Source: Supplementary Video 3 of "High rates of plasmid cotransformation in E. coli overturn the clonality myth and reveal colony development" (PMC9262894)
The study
The authors transform E. coli DH5α with mixtures of near-identical plasmids, each encoding a different fluorescent protein under the same antibiotic selection, and examine which plasmids cells and colonies carry and how colonies grow.

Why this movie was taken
It belongs to the time courses of colonies growing from bacteria taken from a mixed-colour colony. The plasmids are Hi→Teal, Hi→Venus and Hi→Cherry, all strongly and constitutively expressed. Four panels, left to right, apparently: Teal (blue), Venus (yellow), Cherry (red), overlay. The channel assignment is inferred from the colours. Cells grew under a coverslip on agarose at 33-35 °C and were imaged by confocal microscopy (20x/0.5 lens, 4x zoom), with manual refocusing every 20 min. There are 16 frames, probably 20 min apart, but no clock or scale bar is printed.

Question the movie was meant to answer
How do the bacteria in the field grow and become arranged over time, and how is each of the three colours distributed among them?

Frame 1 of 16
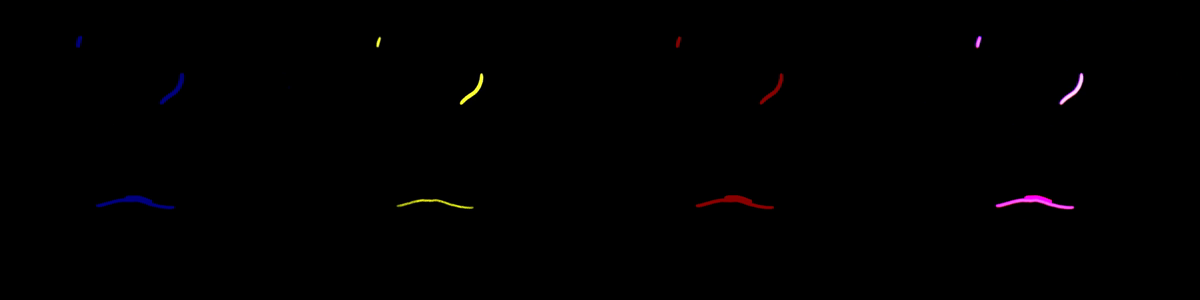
Each *E. coli* here descends from a mixed-colour colony and can carry up to three near-identical plasmids, encoding Teal, Venus and Cherry under the same antibiotic selection. Any one of them should satisfy the antibiotic, so nothing obvious forces a cell to keep all three. Plasmids that share a replication origin are generally copied and partitioned at random from a common pool, so a lineage can drift toward fewer types. Because expression is constitutive, fluorescence roughly reports plasmid content, with a lag because existing protein must be diluted by growth. The movie asks whether the colours stay together or segregate as these founders grow into microcolonies.

The field is still sparse, with a few founders in three places. One is a short rod; another is a long, curved cell or chain. Both carry all three signals, with Venus strong. The lowest group pairs a very long, bent cell or chain with a shorter one lying along its flank. The long member has Teal, Cherry and weaker Venus, whereas its neighbour shows Teal and Cherry but no detectable Venus. This neighbour has probably lost the Venus plasmid or never had it, although very low expression is possible. The long forms show no clear septa, so they may be filaments in which division lags behind elongation, or chains unresolved by this lens.

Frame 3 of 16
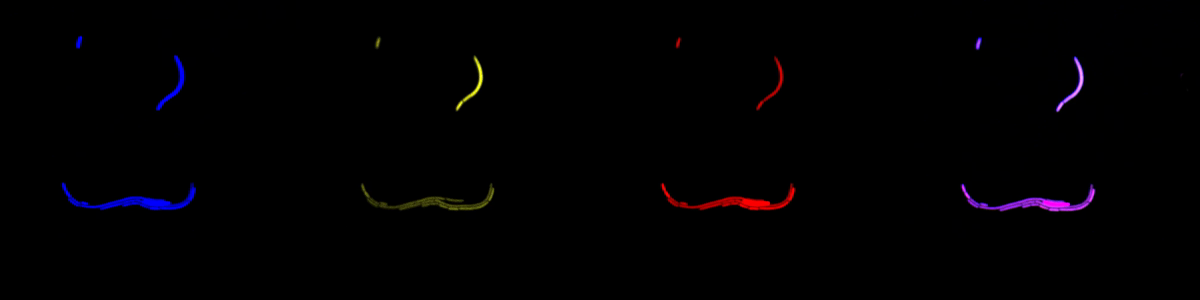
The lower group is turning from two long cells or chains into a microcolony, because division is now catching up with elongation. It first lengthens strongly from end to end. Its span then hardly increases, and growth goes into parallel strands with breaks between shorter segments. Daughters probably separate and slide along one another when pushing further outward becomes harder; adhesion and friction with the agarose could both contribute. The curved cell or chain also lengthens, fastest at first, and a gap near its lower end suggests division there. The short rod barely grows, so it may be dormant or damaged.

Growth is very uneven between the two steps. The group's area more than doubles in the first but rises by only about a quarter in the second, and the curved cell lengthens about 1.5-fold, then by 10-15%. A first interval longer than the second would explain both, so early growth rates are uncertain.

Teal and Cherry remain throughout the lower group. Venus marks most strands but is missing from a compact patch among them, consistent with descendants of the Venus-negative neighbour staying together. The overall brightness shifts also affect the non-growing rod, so display scaling or focus could explain them; they do not establish plasmid gain or loss.

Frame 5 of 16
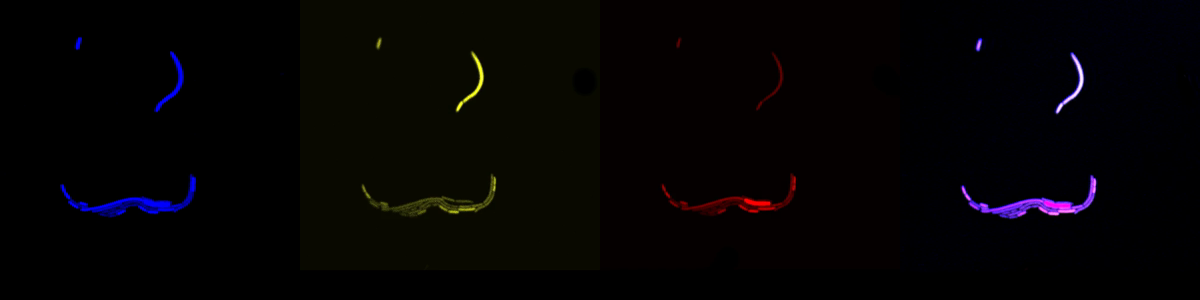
The lower microcolony now thickens instead of spreading, because its cells keep elongating and dividing while the end-to-end span hardly changes, apart from a small extension at one tip. Newly separated short rods first jut from the middle of the flank facing away from the curved cell, then form a bulge of staggered rows. Growth along a confined chain probably builds compression, which cells relieve by buckling and sliding sideways.

The Venus-negative patch stays compact and scarcely enlarges, while remaining the strongest Cherry region. Slow growth, and so less protein dilution, could explain both, though high Cherry plasmid content is also possible.

Venus-positive cells become less alike: short runs along the flank and near the tips outshine neighbours in both Venus and Cherry. Joint brightness suggests differences in total plasmid copy number, dilution or focal height rather than one plasmid replacing another. Changed display scaling may also have made the Cherry differences visible.

The curved cell lengthens slightly and keeps all three signals; the short rod remains static.

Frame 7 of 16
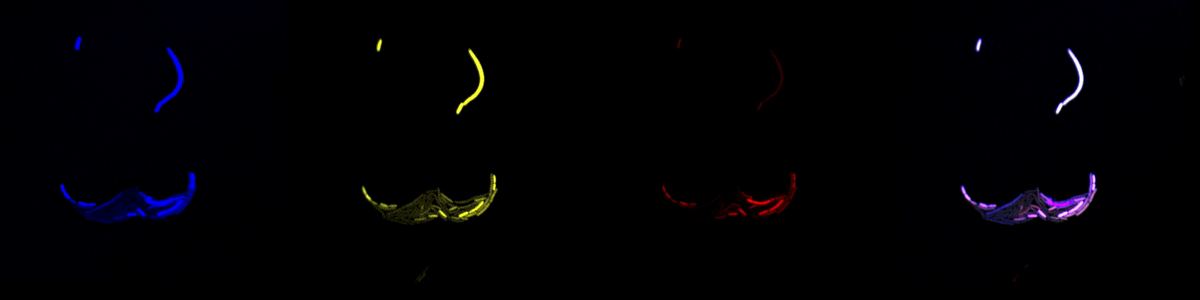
The lower microcolony splits into fast- and slow-growing parts. Thin, dim rods multiply through its centre and one side, fanning into a wedge, while bright rods on the arms and flank change little in size or number. Compression now also buckles the middle toward the curved cell into a sharp peak, most of it in the first half of the interval, and the ends still barely advance.

Teal and Cherry fade strongly in the multiplying cells, whereas the static rod's Teal stays at the top of the display range and its outline does not shrink. Growth is probably diluting old protein faster than it is replaced, which favours dilution over focal height for the brightness differences. The Cherry loss is less certain, since Cherry also dims, by nearly half, in both the curved cell and the static rod, which are hardly growing.

Colour ratios diverge too: a Teal-dominated strand lies beside weakly Venus-positive rods and a few Cherry-tinted ones. This could be early plasmid segregation, though unequal dilution or protein stability could contribute. The Venus-negative patch thins and bends but stays together. The curved cell scarcely grows, with no new division visible.

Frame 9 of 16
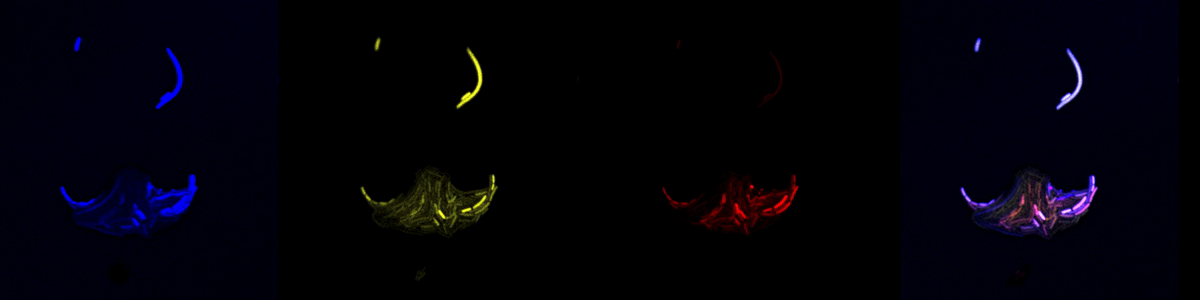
The fast-growing centre now drives the microcolony outward on both flanks, its area rising by roughly 15% in the first half of the interval and 50% in the second. The late jump is so steep that some central cells probably became visible rather than newly formed. The peak toward the curved cell becomes a broad column of parallel rods, and the opposite flank bulges, while the ends stay put. Elongating cells probably realign one another as they push sideways, with bright, slow-growing rods still embedded among them.

Central cells gain visible Cherry while the curved cell and static rod do not, so display scaling alone is unlikely; Cherry production or maturation may be catching up, or focus may have shifted. This weakens my earlier idea of Cherry loss there. Column rods show mainly Venus and Cherry, while Teal dominates elsewhere, consistent with plasmid segregation.

The Venus-negative patch loses much of its Cherry but keeps Teal, and becomes broken, with a rounded body leaving its inner end and small dots along its edge. Short files carrying Teal and Cherry with weaker Venus appear directly beneath it. Its cells may therefore have resumed dividing and diluted their Cherry, though damage or a focal shift remains possible.

The curved cell's end segment, already marked off by a gap at frame 3, has slid alongside the rest by the middle of the interval, shortening the chain by about a tenth; little follows.

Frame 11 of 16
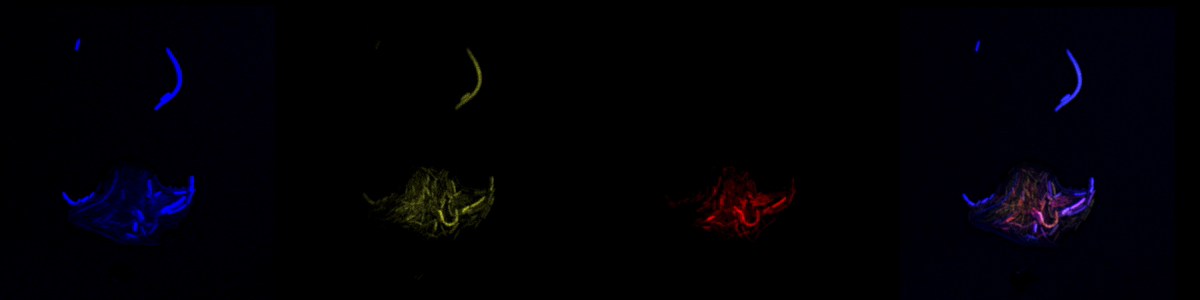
The microcolony now fills in and loses order more than it spreads. Its area grows by only about a fifth, mainly on the flank away from the curved cell, while the column's parallel rods give way to short segments crossing at many angles, mostly in the second half of the interval. Continued division under compression has probably buckled the rows or pushed cells over one another into a second layer, although refocusing to another plane could add to the effect. In other E. coli microcolonies under agarose, spreading slows abruptly when a second layer forms (PMC4208374). Near the centre, a curved cell or chain strong in Venus and Cherry bends into a hook, as if its ends are held by neighbours. Teal is also visible along it, strongest beside one end.

The static rod and curved cell, which hardly grow, lose much of their Venus, and their Cherry falls below detection; Teal remains, and the arms shift the same way. Teal is at the top of the display range in the curved cell, which could hide a decline, and it dims somewhat in the static rod. Dilution cannot explain the losses in cells that do not grow. Bleaching without replacement, focus and detection limits are all plausible, whereas central cells keep both signals, probably by ongoing synthesis. Teal dominance in non-growing cells is therefore poor evidence of segregation, which qualifies my frame 9 reading.

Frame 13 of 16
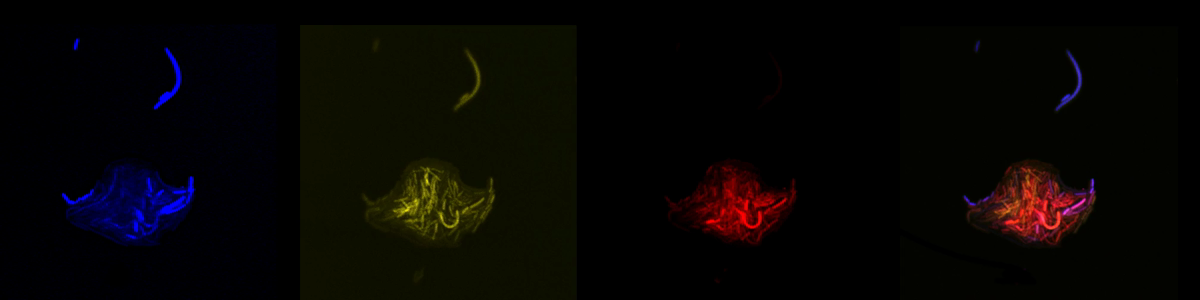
The microcolony keeps growing, but slowly: its dome edges a little further toward the curved cell and its far flank fills out, while the arms and ends hold still. A faint, diffuse rim now surrounds the sharply resolved rods, probably dim or out-of-focus cells at the growing edge. The hooked cell or chain barely changes shape.

Neighbouring growing cells now differ clearly in colour. In the first half of the interval, Venus-rich groups stand out in the column and on the side away from the hook, and a file of rods outside one bright arm shows Venus with little Cherry or Teal. Just inside that arm, a cluster of short rods is rich in Cherry and Teal with little Venus. Such opposite ratios within one frame cannot come from gain alone, and they persist. For the Venus-rich groups, plasmid segregation followed by clonal growth is the likeliest explanation. The Venus-poor cluster lies where the Venus-negative patch had been and shares its colours, so it may simply descend from that founder without any new plasmid loss.

The later, general Cherry rise is less informative: Venus background rises too, suggesting changed gain or scaling. Faint Cherry also becomes detectable in the curved cell again, so a detection limit explains part of its earlier disappearance and the case for bleaching is weaker.

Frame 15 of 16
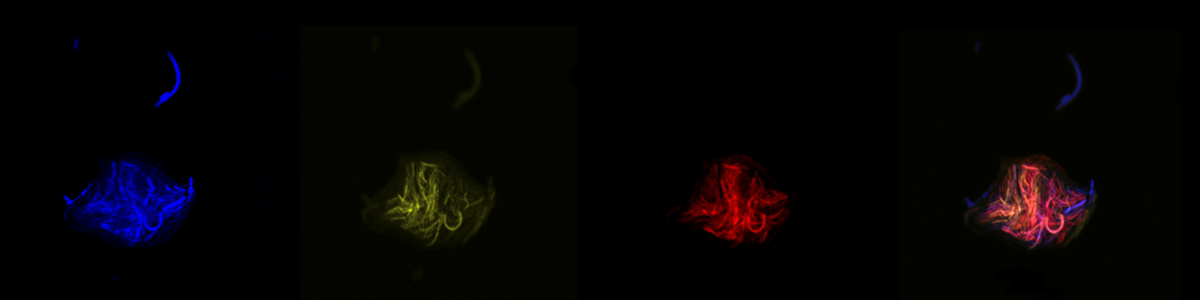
The microcolony now adds cells mainly within its existing footprint or in depth: the dome creeps slightly toward the curved cell, while the arms and ends stay put. Its interior also gains Teal, mostly in the second half of the interval, just as Teal weakens in the static rod and Venus blurs in the curved cell. Gain alone cannot produce these opposite changes. The likeliest explanation is refocusing above the surface-attached cells, into rods stacked by growth under compression, which supports the second layer I proposed earlier. Slower dilution or continued Teal synthesis could add to the rise.

Many column and central rods now combine Teal with Cherry, and the hooked cell or chain still shows all three signals clearly. Segregation therefore looks incomplete: a Venus-rich region persists on the side away from the hook, and Cherry still dominates parts of the column, but mixed cells remain between them.

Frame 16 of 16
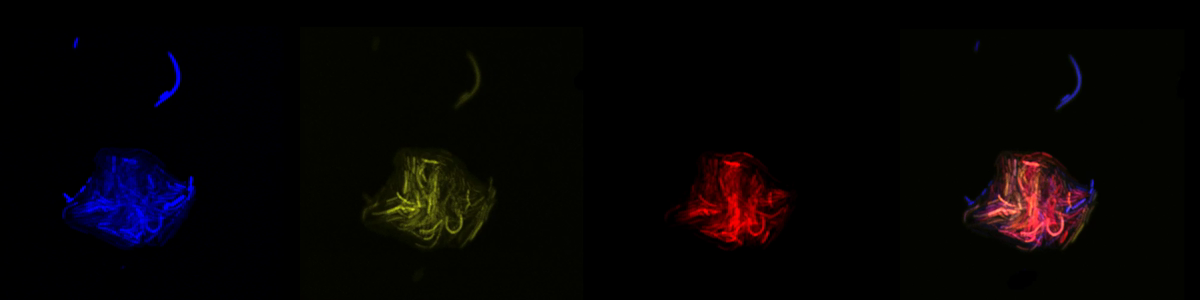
The microcolony ends the movie still growing slowly: its dome edges a little further toward the curved cell, while the arms and hooked cell or chain barely move. Rods at the dome's rim, only partly resolved before, now sharpen into Cherry-rich files arching along the boundary, beside thin, dim rods atop the column. This supports my frame 13 reading of real cells at the edge; pressure from behind has probably turned some of them sideways. The static rod regains Teal, so its frame 15 weakening was mostly focal.

Near the hook, a short Cherry-dominated rod lies close to a file showing Venus with little else. Such neighbours strengthen the case for segregation into clonal patches, whereas the general Cherry rise could be focus, scaling or maturation. Many central rods still mix Cherry and Venus, and the hook keeps all three signals, so sorting is incomplete. Inherited protein can outlast its plasmid, so these colours cannot prove which plasmids remain.

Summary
A few *E. coli* founders, imaged for about 5 h if the 16 frames are 20 min apart, behaved very differently. Both growing groups jumped in size between the first two frames, so that interval may have been longer. The static rod barely grew. The curved cell or chain lengthened early, mostly by frame 3; its end segment slid alongside by frame 8, after which it nearly stopped. The lower pair produced almost all the growth. By frame 5 it had lengthened and divided into parallel strands, and its ends hardly advanced after frame 2. Dim, fast-growing central cells then pushed out both flanks, forming an aligned column by frame 9. That order broke down by frame 11, and later growth mostly filled the footprint or probably stacked cells, with the dome creeping outward to frame 16. Compression between slow-growing arms and friction with the agarose probably drove this buckling. In other *E. coli* microcolonies under agarose, spreading also slows when a second layer forms (PMC4208374).

Constitutive reporters reveal plasmid content only with a lag, through synthesis, maturation and growth dilution. Neighbours nevertheless came to differ in colour, consistent with random plasmid segregation in some lineages.

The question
The movie answers the question partly. It shows growth and arrangement well: two long cells or chains become layered strands (frames 1–5), an aligned column with bulging flanks (frames 7–9), then a disordered, probably multilayered dome (frames 11–16).

Colour distribution is less certain. Most founders start with all three signals, but one lower member lacks detectable Venus (frame 1). By frames 12–16, Venus-rich and Venus-poor groups lie near one another, while many central cells and the hooked one remain mixed. One Venus-poor cluster, rich in Cherry and Teal, lies where the Venus-negative founder's patch had been, so its colour may be inherited rather than newly sorted. The Venus-rich groups are better evidence of segregation. Teal remains the dominant signal in the slow-growing arms, curved cell and static rod. Sorting therefore appears patchy and incomplete. Focus, display scaling and inherited protein prevent reading plasmid content directly.

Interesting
1. Lineages within the microcolony grow unequally: bright arms stall while dim central rods multiply (frames 7–16), and the separate curved cell stalls too. Heavy expression may burden cells, or brightness may simply follow slow dilution. I am confident of the difference, not its cause. Single-cell tracking with inducible expression could separate these.

2. Non-growing cells keep visible Teal while Cherry fades from frame 3 and Venus from about frame 10. Teal may be more stable or photobleach less, so colour could report physiological state as well as plasmids. Confidence is low: Teal often sits at the top of the display range, it too dims in the static rod, some Cherry loss was a detection limit, and a static rod in a companion movie of this study keeps strong Cherry beside Teal for most of its recording. Single-plasmid strains, with translation blocked and illumination varied at fixed, unsaturated gain, would test it.

3. A long cell or chain bends into a hook within the microcolony (taking shape in frames 9–11, then lasting to frame 16) and keeps all three signals. It may be a filament with blocked division, perhaps from stress, bent by its neighbours. Confidence in the bending is high, but low that it is one cell. Membrane and DNA stains with higher-resolution z-stacks would show septa, and an SOS reporter would test for DNA damage.

